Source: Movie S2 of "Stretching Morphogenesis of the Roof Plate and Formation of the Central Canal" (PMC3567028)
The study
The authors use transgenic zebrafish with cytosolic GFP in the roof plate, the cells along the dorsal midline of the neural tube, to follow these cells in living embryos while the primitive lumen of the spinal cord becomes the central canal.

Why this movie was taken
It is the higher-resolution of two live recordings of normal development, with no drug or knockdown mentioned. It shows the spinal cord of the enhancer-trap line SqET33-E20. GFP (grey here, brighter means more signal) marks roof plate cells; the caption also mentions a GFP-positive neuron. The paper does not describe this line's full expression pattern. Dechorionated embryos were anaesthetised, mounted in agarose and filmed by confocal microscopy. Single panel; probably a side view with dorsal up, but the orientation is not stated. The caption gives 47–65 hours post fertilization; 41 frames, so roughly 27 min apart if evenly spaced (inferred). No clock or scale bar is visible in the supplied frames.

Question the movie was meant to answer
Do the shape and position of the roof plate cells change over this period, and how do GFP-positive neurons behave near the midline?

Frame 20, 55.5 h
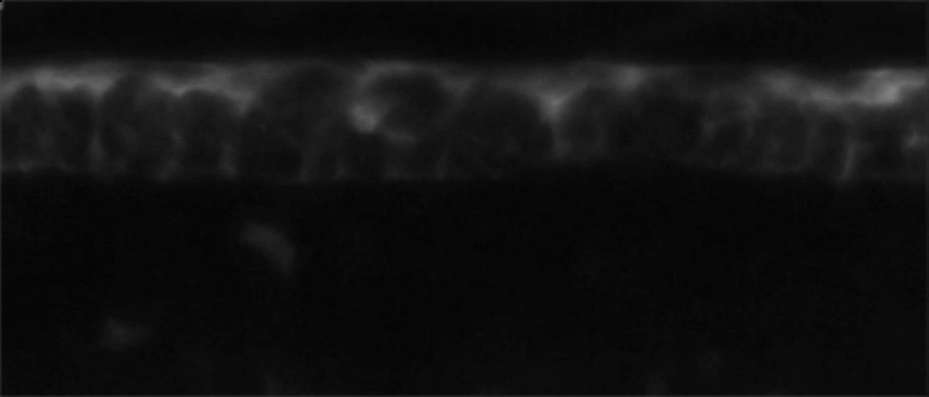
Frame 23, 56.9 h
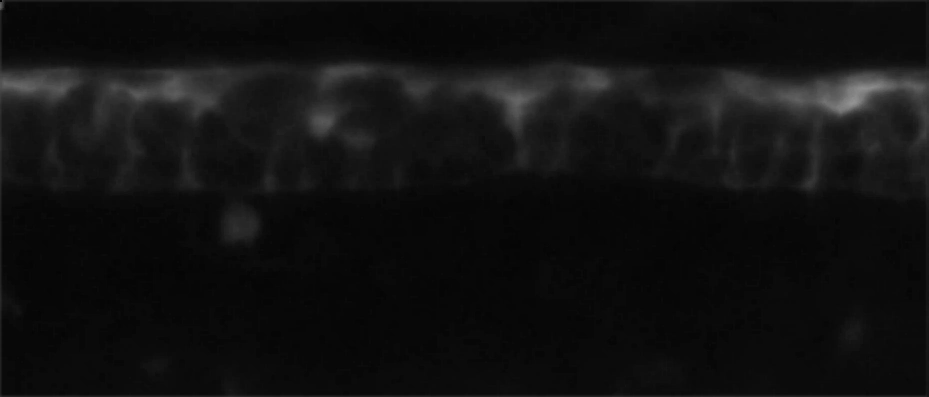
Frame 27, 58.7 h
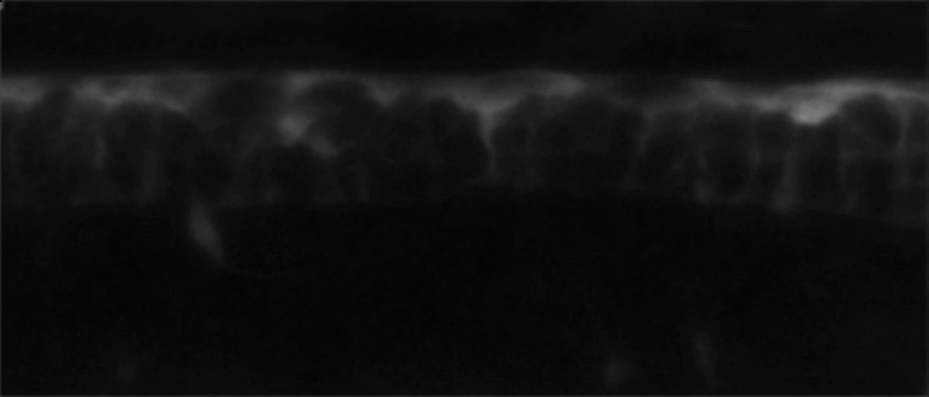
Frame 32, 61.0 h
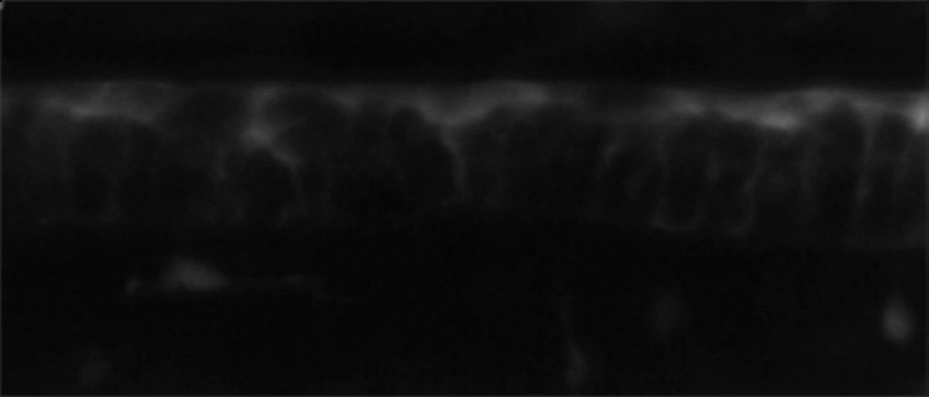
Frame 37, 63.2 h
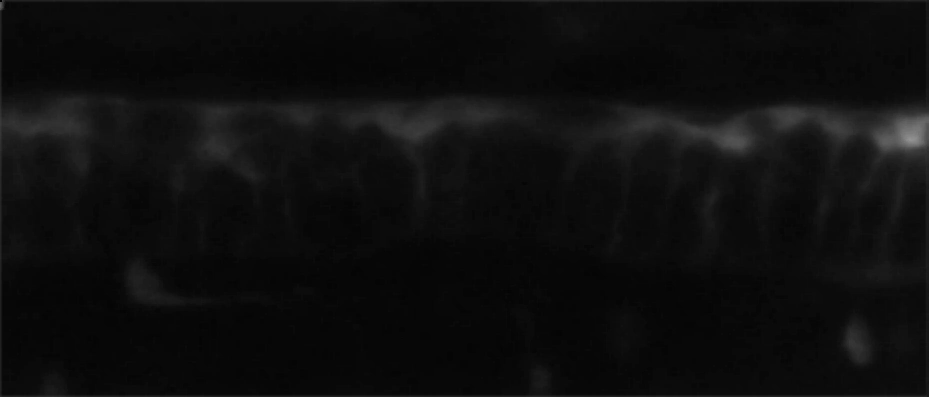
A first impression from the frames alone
Deep cell alternates in and out of the roof plate layer on successive frames, with shrinking excursions. Seen: the tip meets the layer at 57.8 h. The body is inside at 58.2 h, out at 58.7 h, inside the lower part at 59.1 h and out at 59.6 h. Only the tip crosses at 60.0 h, and the cell is out again at 60.5 h. A thin ventral process remains at the fixed bend. The notes list these visits but not the regular alternation or the decreasing reach. Inference: the soma may be shuttling along an anchored process and being repeatedly refused, or probing before it changes to longitudinal migration. The alternation is at the sampling limit, so the true movement may be faster.

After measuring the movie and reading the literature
Anchored cell repeatedly pokes the roof plate
In one zebrafish spinal cord movie, a single glowing cell, which the authors call a neuron, moves up to overlap the dorsal midline cell layer and back three times in about three hours, reaching less far each time above a steady fibre to which it is attached.

The decisive tests of cause cannot be run here: there is no depth information, no minute-scale sampling, no marker and no roof plate ablation. What follows describes one cell in one movie.

Between about 57.8 and 60.5 h this GFP-positive cell moves dorsally to overlap the lower roof plate layer and withdraws, three times. The fraction of its mask inside the layer runs 0.69, 1.00, 0, 0.96, 0, 0.44, 0 over frames 25-31 (seen). The first reader's observation is therefore confirmed, with small corrections at frames 25 and 30.

The motion is not drift. A longitudinal fibre stays 200-203 px below the dorsal line through frame 33, while the soma's height above it changes with step rms 39.7 px, against 8-11 px for three noisy control cells. Tip height above the fibre declines over the three peaks, 114, 103 and 86 px, then 57 and 42 px, although the layer edge is approaching the fibre. Later the cell lies along the fibre.

Several results limit the reading. Strict alternation of seven independent positions happens by chance 11% of the time, so no rhythm is shown. Three declining peaks alone have a one in six chance. Integrated signal is roughly halved when the cell is inside, although its edges are not blurrier; shape and bright surroundings may explain part of this, but movement in depth or beside the roof plate remains possible. The process joining soma and fibre is clear at frames 28 and 30, faint at 25 and 26. Of two deep cells that reach the layer, only one withdraws; the other is still within the layer when filming ends.

The source paper already carries the core. Its Movie S2 caption describes 'failed attempts of the GFP-positive neuron to cross the midline' as evidence of a barrier. Figures 1-8 and S1 show no track of this cell. Movie S1 is too coarse and saturated to test repetition. The nearest separate report opened is boundary sampling by oligodendrocyte progenitor processes at the motor exit point, which differs in cell type, boundary and moving part. Mouse dorsal commissural axons can cross without a roof plate, a caution against an absolute barrier.

What is left as new is measured detail: three attached, shortening excursions before settling. Repulsion, tether pull and undirected exploration all remain open. Fast z-stacks with neuronal and roof plate membrane labels would separate them.

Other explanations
Not mutually exclusive.
1. Drift or frame artefact: 0.03. Fibre and dorsal line steady while the soma steps 16-51 px; no repeated frames.
2. The soma passes beside the roof plate, or partly in depth, rather than into it: 0.4. FOR: lateral view; GFP-positive dorsal interneurons lie lateral to the roof plate (Figs 1E-J, 2E-F); integrated signal falls when inside. AGAINST: edges no blurrier inside.
3. Irregular exploratory movement, undersampled, no refusal: 0.5. Step statistics fit equally well.
4. Pull from the attached process returns the soma: 0.3. FOR: soma returns toward a steady fibre. AGAINST: process only faint at f25-26. Not separable from repulsion.
5. Another cell type, such as oligodendrocyte progenitor or microglia: 0.2. FOR: motile, changes shape, boundary sampling known in progenitors at this age. AGAINST: long longitudinal processes; authors call it a neuron. No marker in the movie.

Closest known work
Nearest: PMC3567028 (opened), same movie; caption already reports failed attempts. Left as new: only the measured detail for one cell (three excursions, steady attached fibre, declining reach, settling along it).
PMC4181976 (opened, passages): oligodendrocyte progenitors, 54-72 hpf, send processes out at the motor exit point for about 10 min or less and retract on contact with motor root glia. Same: repeated boundary sampling. Differs: processes, not somata; other boundary; minute-scale contact and ablation shown.
PMC8395932 (opened, passages): review; roof-plate-derived midline glia as barrier to axons. Differs: no live soma behaviour.
PMC4511845 (opened, passages): mouse dorsal commissural axons cross the dorsal midline, still in dreher mutants lacking a roof plate. Differs: axons, mouse; cautions against an absolute barrier.
PMC2525818 (opened, passages): the SqET33-E20 line; no spinal soma excursions found in passages read.
PMC7108746, PMC3062553, PMC11790904: abstracts only; ratcheting delamination and somal translocation in other settings.

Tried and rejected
In-plane drift rejected by the steady fibre and dorsal line. Repeated frames rejected. A regular rhythm was not demonstrated. Plain defocus disfavoured by edge sharpness, but the halved integrated signal leaves depth movement open. My earlier statement of similar sharpness was by eye; it is now measured. First edge detector failed after f30 and was replaced. Movie S1 blob search uninformative. Literature searches on somal to-and-fro movement, dorsal longitudinal interneurons, midline soma crossing and microglia found no closer report.

